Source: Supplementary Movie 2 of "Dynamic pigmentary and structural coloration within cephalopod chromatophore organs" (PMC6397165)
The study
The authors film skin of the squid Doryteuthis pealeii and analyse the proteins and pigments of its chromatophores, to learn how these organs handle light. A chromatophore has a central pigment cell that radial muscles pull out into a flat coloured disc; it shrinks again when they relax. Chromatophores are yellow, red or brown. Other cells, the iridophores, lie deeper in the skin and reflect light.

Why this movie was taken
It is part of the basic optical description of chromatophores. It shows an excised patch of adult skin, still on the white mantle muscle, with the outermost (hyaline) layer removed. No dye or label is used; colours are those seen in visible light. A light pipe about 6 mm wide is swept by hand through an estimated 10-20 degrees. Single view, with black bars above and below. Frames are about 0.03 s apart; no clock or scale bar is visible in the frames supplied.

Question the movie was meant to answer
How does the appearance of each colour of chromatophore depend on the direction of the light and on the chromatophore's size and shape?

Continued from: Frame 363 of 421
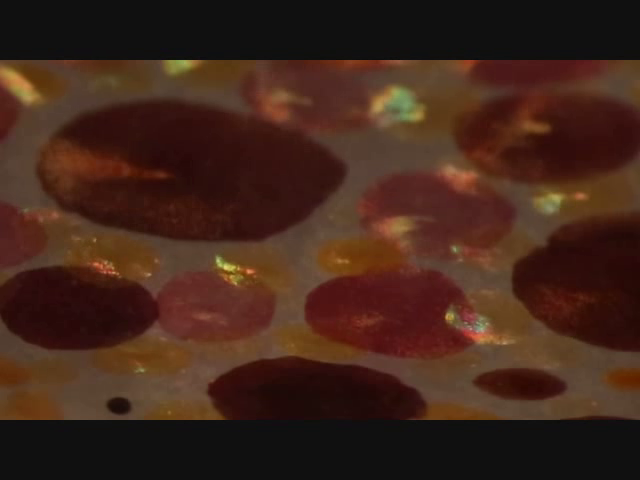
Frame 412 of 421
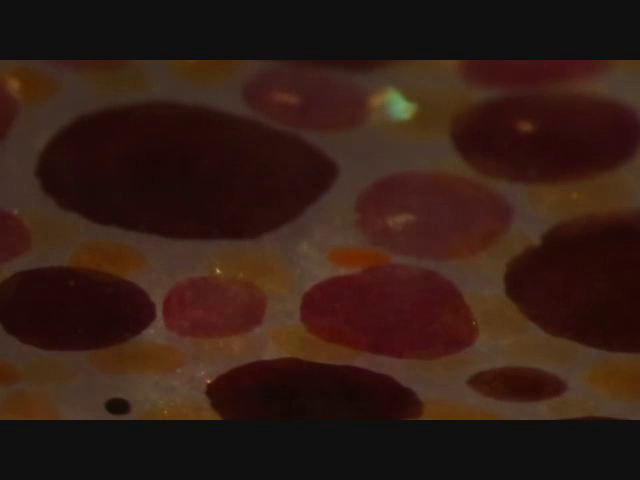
The light leaves and takes the sheen with it while radial muscles keep spreading sacs, so expansion alone no longer produces reflection. The largest brown disc dulls over about 0.8 s as it narrows somewhat, so muscle may contribute at first. Its wedge returns weakly as it widens, with glints reviving on several yellow cells, then vanishes while the disc is still broad; this implicates a brief swing back of the light.

The yellow cell above the left brown disc packs to an orange spot, reopens with faint glints during that swing, then stays open but matte. The far-right yellow cell also ends open and matte, as does the one between the right-hand brown discs, whose breadth now gives no green.

Green glints beside the uppermost red cell and a cream spot on the upper red disc persist, probably because those facets are tilted differently, though stationary glare is possible. The small reddish cell is compact at intervals of about 0.9 s, supporting that period, while the pale red cell pulses out of step.

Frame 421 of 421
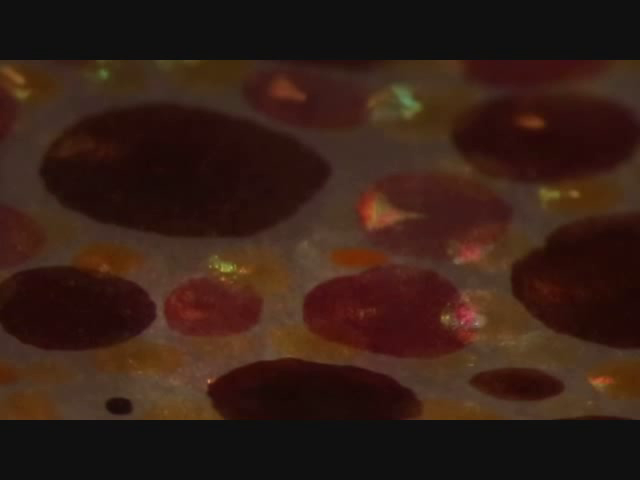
Chromatophores already open turn reflective again as the light swings back, ending the movie with a clear demonstration of angle dependence. Nearly all the gain comes in the last 0.07 s, while the tissue between cells hardly brightens and most outlines hold. The open, matte far-right yellow cell gains orange-pink glints, and the largest brown disc regains faint copper despite narrowing slightly. The yellow cell above the lower red disc, still packed, stays matte, as do the left and lowest brown discs.

On the upper red disc, the cream spot I thought might be stationary glare lengthens into a streak, then an orange-to-yellow wedge pointing to the centre, so a reflector tied to the sac is more likely. The yellow cell between the right-hand brown discs passes from orange-pink to yellow-green, again fitting interference.

Radial muscles remain active: the pale red cell loses about 40% of its area, then starts to re-expand quickly in the last two frames. It gains orange glints while still smaller than when it was matte at the start, so size alone does not set its sheen.

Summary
Each chromatophore combines an absorbing pigment sac with directional reflection. Radial muscles spread the sac into a thin, pale disc; recoil packs its pigment into a darker spot. At first (0 s) the patch showed only absorption. As the light swung, sheen appeared within disc outlines at about 1.0 s, then on all three colours by 1.1 s: green to gold on yellow cells, orange to pink on red, copper on brown. It faded by 2.4 s, returned by 3.0 s, rose briefly near 7.5 s, weakened by 8.3 s, returned at 8.8 s, nearly vanished by 13.7 s and revived at 14 s.

Throughout, radial muscles drove sacs separately: one small reddish cell cycled about every 0.9 s, while a pale red one pulsed at first about every 0.6 s. Yellow sacs often gained glints on spreading and lost them on shrinking, most convincingly between 8.8 and 10.5 s, when the light seemed nearly steady. Reflectors probably lie in or over the sac: green glints covered red pigment where cells overlapped. The movie cannot identify their cells or molecules.

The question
The movie answers partly: clearly that direction matters, less clearly for size and shape. All colours gained or lost sheen while many outlines barely changed (frames 32-39, 63-73, 412-421). Yellow cells shifted hue most, red ones showed banded orange to yellow-green patches, and brown ones mainly coppery streaks and wedges. Packing deepened yellow to orange or dark red, and darkened red cells. Spreading often switched on yellow sheen (frames 264-363); another movie of this study, with fixed light and electrical stimulation, also shows yellow sacs glinting as they open. But open cells also went matte (frames 251, 412) and one compact yellow cell glinted across most of its area (frames 34-39), so expansion favours reflection without being sufficient or always needed. Two brown discs stayed almost matte. Angles were unmeasured, muscles moved simultaneously, and local tilt is unknown, so no angle-colour or size-colour law can be derived.

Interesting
Reflecting facets return in place. The upper red disc shows a centre-pointing wedge at one end in frames 32 and 421, about 13 s apart, and the largest brown disc shows similar wedges. This could mean radial folds or sheath cells anchored over the sac; sheath cells do surround the sac and its muscles in this species (PMC4564192). I am fairly sure of the recurrence, unsure of the structure. Test by measured-angle imaging, then electron microscopy and reflectin labelling of the same cell.

Stretch may tune hue. The yellow cell between the right-hand brown discs was often greenest when broadest, perhaps because its layers thin or tilt. Confidence is moderate: its greenness rose and fell with its breadth over several pulses, but only loosely, with exceptions. Test with a fixed lamp, stimulated expansion and spectra from one cell.

Excised skin keeps pulsing. The small reddish cell kept its rhythm, about 1.1 per second, through large changes in brightness, so the swinging lamp probably does not pace it. Denervated chromatophores of another squid oscillate only below 1.5 Hz (PMC3069962), so local muscle excitability is plausible; residual nerve activity is not excluded. Light-sensing proteins are present in these radial muscles (PMC4564192), so a subtler effect of light is possible. I am confident of independence, but not of its source. Test in constant light and darkness (infrared imaging), with nerve conduction or transmitter receptors blocked.

